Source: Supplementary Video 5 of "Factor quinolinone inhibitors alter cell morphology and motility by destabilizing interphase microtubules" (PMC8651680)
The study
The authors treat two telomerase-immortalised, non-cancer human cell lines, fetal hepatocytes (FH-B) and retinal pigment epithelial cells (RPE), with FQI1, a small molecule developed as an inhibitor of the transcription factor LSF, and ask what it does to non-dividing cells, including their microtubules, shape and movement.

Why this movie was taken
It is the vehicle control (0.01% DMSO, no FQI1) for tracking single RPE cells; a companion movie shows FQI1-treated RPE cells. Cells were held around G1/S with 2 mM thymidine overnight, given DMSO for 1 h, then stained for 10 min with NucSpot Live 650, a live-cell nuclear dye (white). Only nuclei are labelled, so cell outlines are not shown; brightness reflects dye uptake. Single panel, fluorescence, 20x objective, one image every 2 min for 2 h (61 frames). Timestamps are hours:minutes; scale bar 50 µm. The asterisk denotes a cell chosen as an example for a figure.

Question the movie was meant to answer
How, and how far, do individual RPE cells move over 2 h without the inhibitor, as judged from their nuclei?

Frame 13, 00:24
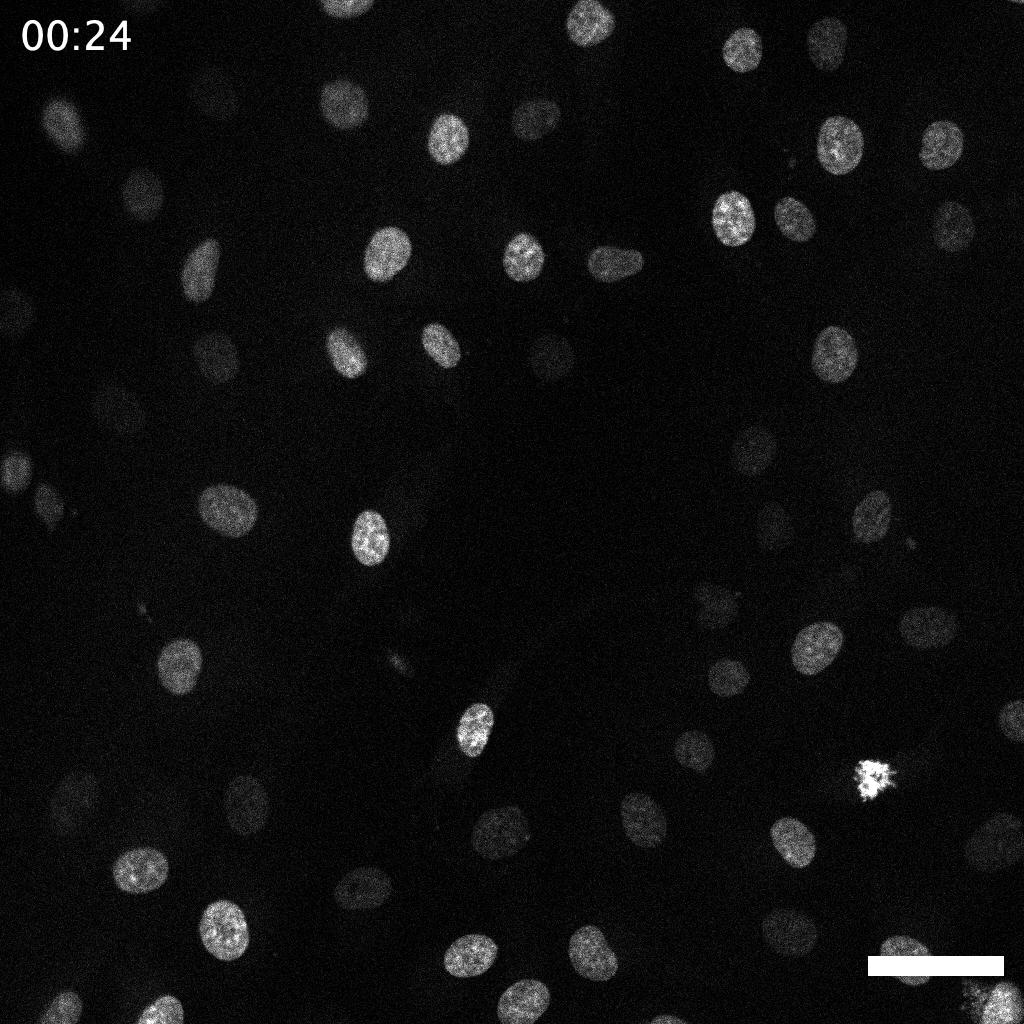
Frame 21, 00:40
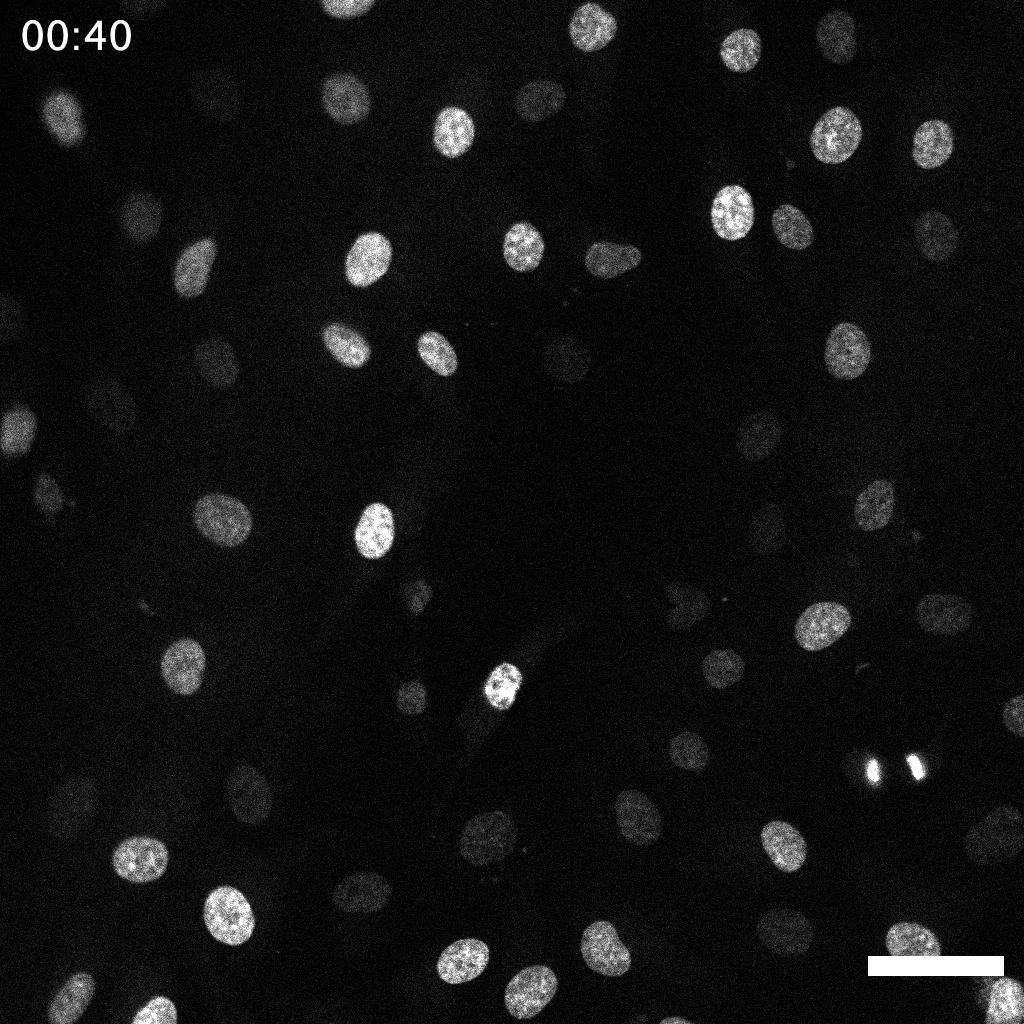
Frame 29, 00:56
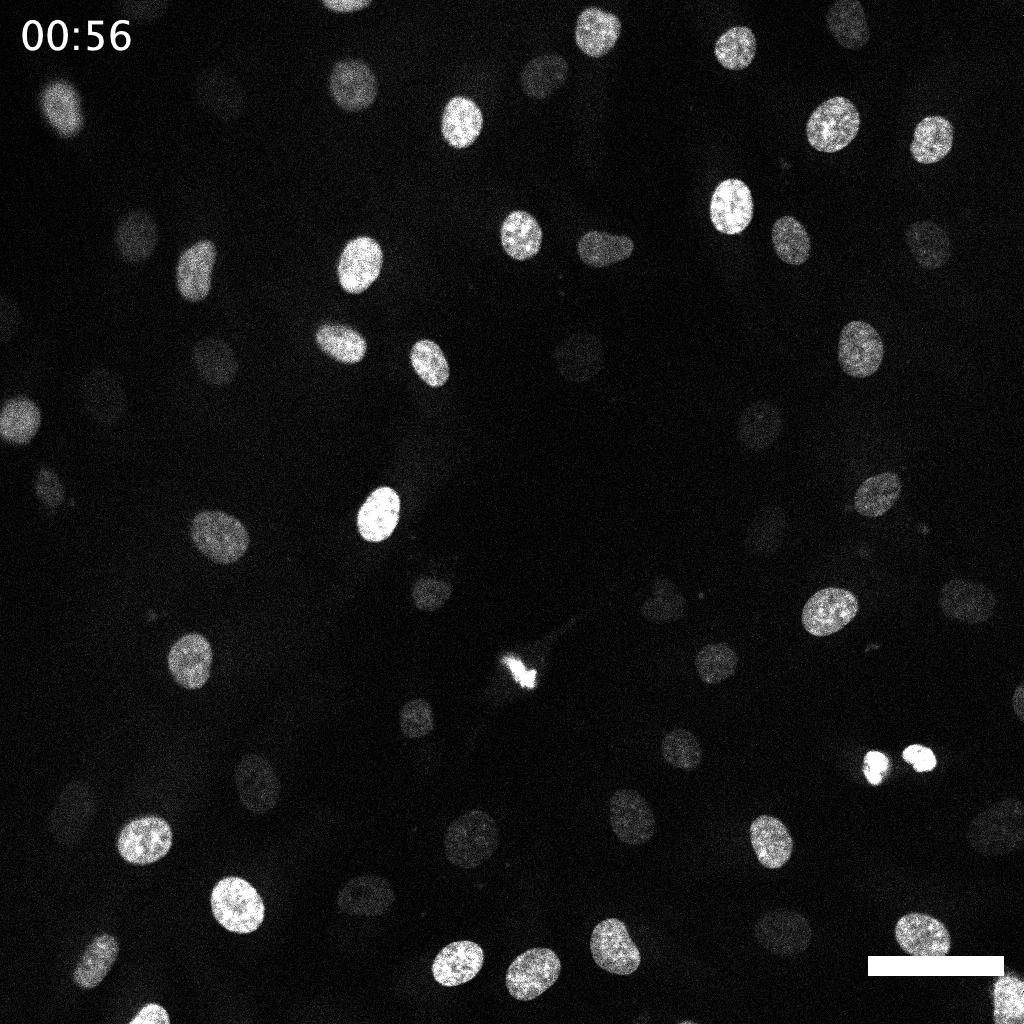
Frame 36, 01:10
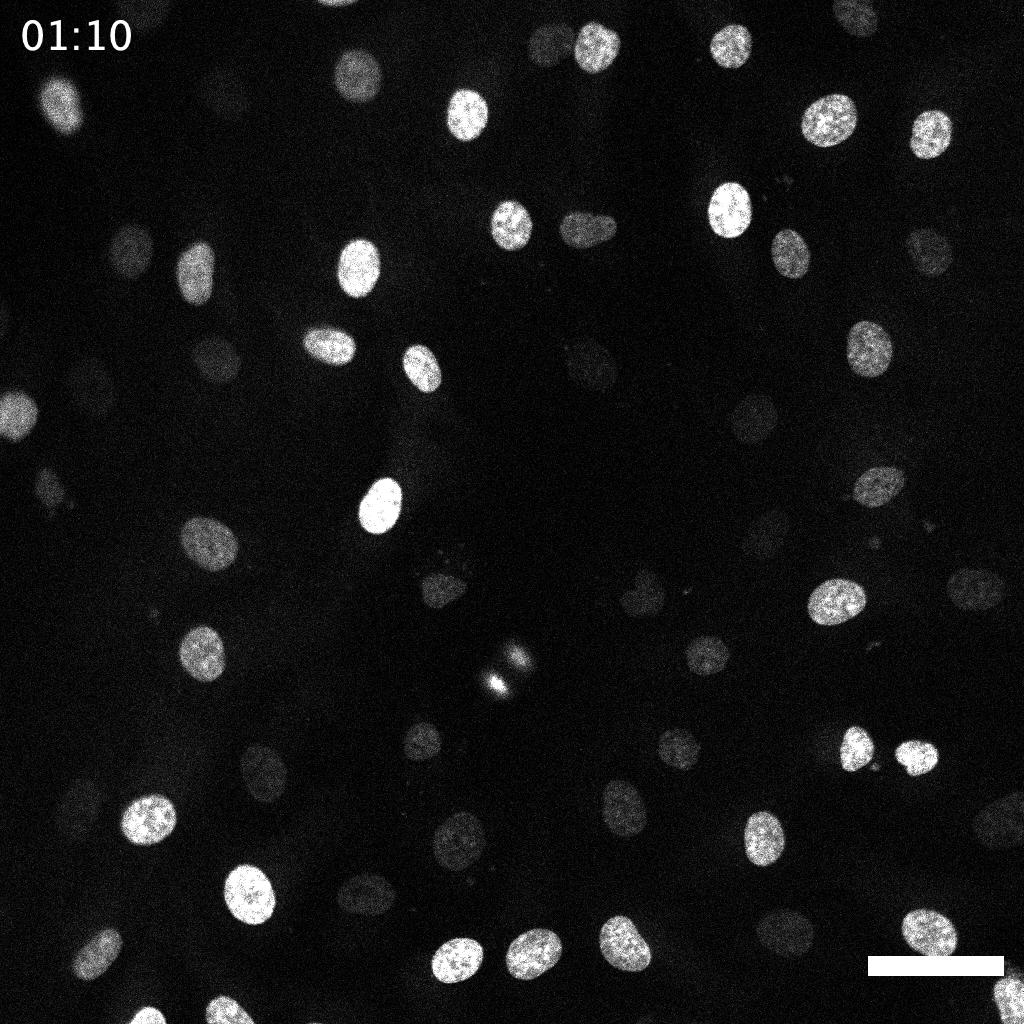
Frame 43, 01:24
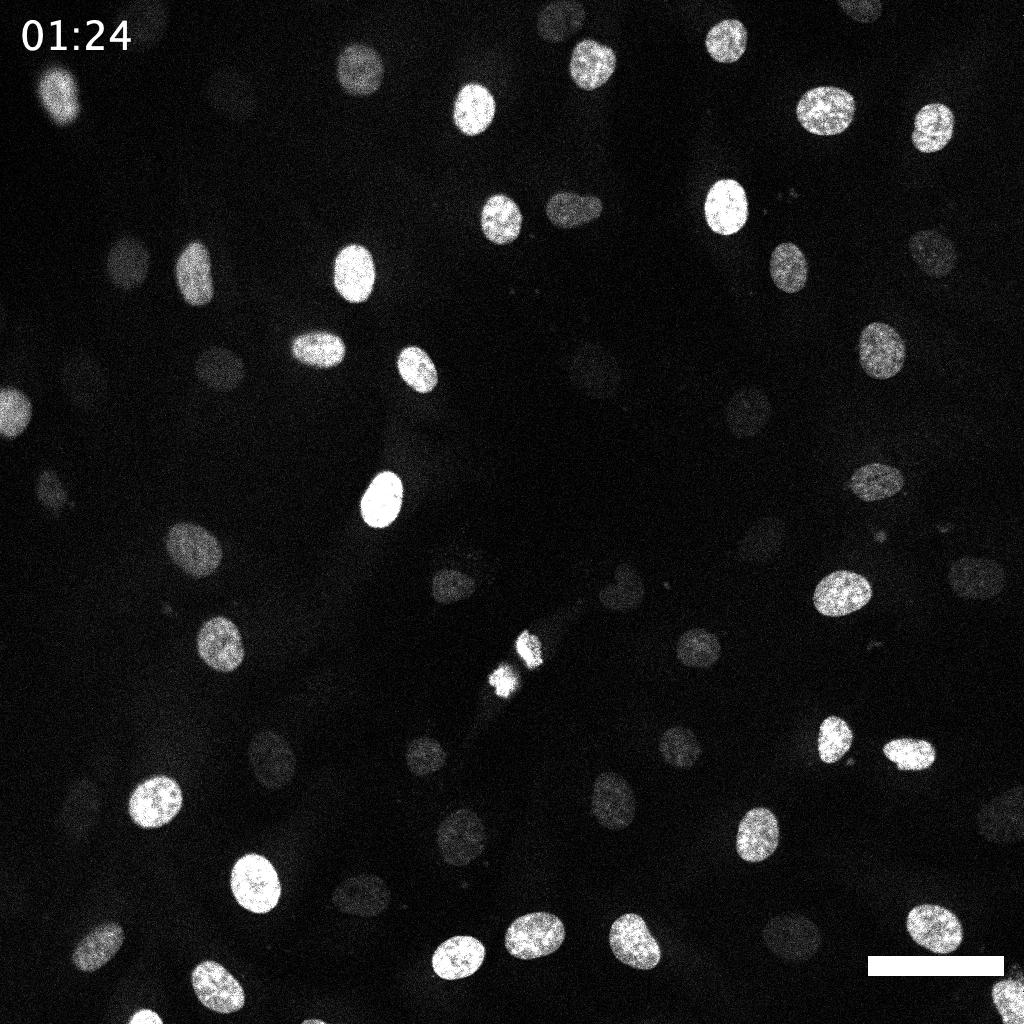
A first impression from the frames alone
Two interphase cells approach, pass, then speed apart, with a nuclear indentation near closest approach. The notes call these neighbours persistently diverging, but the whole movie shows an encounter. By eye, their centres close from about 60 µm at 00:24 to about 40 µm at 01:10 and about 35 µm around 01:24-01:34, then part to about 60 µm by 02:00. The upper nucleus first moves toward its partner and then turns sideways. The lower one roughly triples its net speed, from about 0.2 to 0.7 µm/min. The upper nucleus is transiently indented at 01:32-01:34, near closest approach. Contact between unlabelled cell bodies could have triggered repolarisation, as in contact inhibition of locomotion, and briefly squeezed the nucleus. That link is inference: contact is not visible and this is one encounter.

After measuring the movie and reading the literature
Two neighbouring cells pass; collision response not shown
Two neighbouring cells in a sheet really do approach, pass and separate, but one of the two already had its cell body biased along its later path and sped up long before closest approach, so this single encounter does not show a collision response, although a repulsive turn of the other cell is not excluded.

The first reader saw two retinal pigment epithelial nuclei approach, pass and part. That is real, in one pair. Their centres go from 60 µm apart at 00:24 to 34.8 µm at 01:32 and back to 60 µm at 02:00. With field drift removed, the upper nucleus turns by 73° and the lower one goes from 0.19 to 0.75 µm/min, the largest gain of 48 tracks.

The proposed cause, contact then repolarisation and a squeezed nucleus, is not supported. The deciding tests, membrane imaging and a second control movie, cannot be run here.

The lower cell argues against it. Its speed doubles by 00:56, about 36 minutes before closest approach, and it turns only 18°. Faint dye shows its cytoplasm lying to the right, near its later path, from 00:12. No empty gap was detected between the nuclei in 12 frames tested, so closest approach of nuclei probably does not mark first contact (inference). Early cytoplasm bias matches later heading in 15 of 21 cells, but so does early heading, so this may be plain persistence. The bias also weakens as the cell accelerates.

The upper cell is less clear. It slows from 0.48 to 0.37 µm/min at about 43-40 µm, turns away, then reaches 0.63, as a repelled cell might. Its cytoplasm does not predict that direction. However, a dip then rise is seen in 9 of 35 cells, and its turn ranks 17th of 48.

Across 10 encounters in this movie, speed change is no greater than for random cells or times (p=0.42, 0.59). Turning is slightly greater (48° against 34-35°, p=0.05, uncorrected), which counts against me. Speed rises are common, in 20 of 45 cells. None of the three other movies gives a usable replicate.

The dent is visible at frames 46-51 but shallow by contour, and does not face the partner. As it appears the nucleus blurs and shrinks in projection, and stays so to the end. It is the most blurred of 42. Tilting or lifting out of focus fits better than a push, but no z-stack can confirm it.

The nearest paper, PMC3773336, describes slowing, repolarisation and acceleration after seen contact. Passing is a recognised collision outcome (PMC5161303). The source paper reports net displacement only, including in Supplementary Fig. S5c,d.

I conclude, at about 70%, that two adjacent cells passed by ordinary persistent movement. A repulsive turn of the upper cell remains possible, at about 20%. Nothing is claimed beyond this pair.

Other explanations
1. Contact inhibition of locomotion in the upper cell (about 20%). For: dip at 43-40 µm, turn and acceleration; borderline extra turning in encounters. Against: dip then rise in 9 of 35 cells; turn rank 17 of 48; no speed effect over 10 encounters; contact unseen. For the lower cell it is unlikely (about 5%): no dip, 18° turn, early bias.
2. Lower cell follows the asterisked cell's tail (possible contributor, about 20%). For: its front reaches that tail by about frame 29, about when its speed doubles. Against: one case; the order cannot be separated.
3. Push from the cell below-left (about 5%). For: it too speeds up to 0.4-0.47 µm/min. Against: nuclei stay at least 63 µm apart.
4. Partner squeezes the upper nucleus (under 10%). Against: dent not on the facing side, with lasting blur and signal loss. Tilt or lift out of focus is favoured but untested (no z-stack).
5. Drift or tracking error (under 2%): separation is independent of drift.

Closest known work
PMC3773336 (opened), nearest: contact inhibition in neural crest. Same: nuclear distance falls then rises; speed drops then rises, as in our upper cell. Differs: contact and a new protrusion away from it are seen there; our lower cell has no drop. It warns that speed changes occur by chance and that rotation in 2D can hide a response.
PMC5161303 (opened): model of collision outcomes including walk-past, citing about 2% in neural crest and occurrence in epithelial cells. Same: passing with opposite polarity. Differs: stripes, simulated.
PMC6131553 (opened): self-propelled polarised cells in confluent keratinocyte sheets; long-range coordinated, unlike this pair.
PMC8784505 (not opened, abstract): cryptic lamellipodia in epithelial collectives.
Left as new: only this one RPE example.

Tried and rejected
My first draft said that neither cell slows: wrong, the upper one dips by about 23%. It also used early cytoplasm bias as independent proof of cause: early heading predicts as well, 15 of 21 each. Drift as the cause: rejected. Encounter-triggered speed-up: no effect in 10 pairs. Contour depth as proof of a squeeze: unreliable, since after frame 50 the deepest point lies on other edges and touching objects give false depths elsewhere. Whole-field focus change: rejected, only 2 of 42 nuclei blur by more than 20%. Checks returned nothing and the last part of a check crashed; all were rerun.

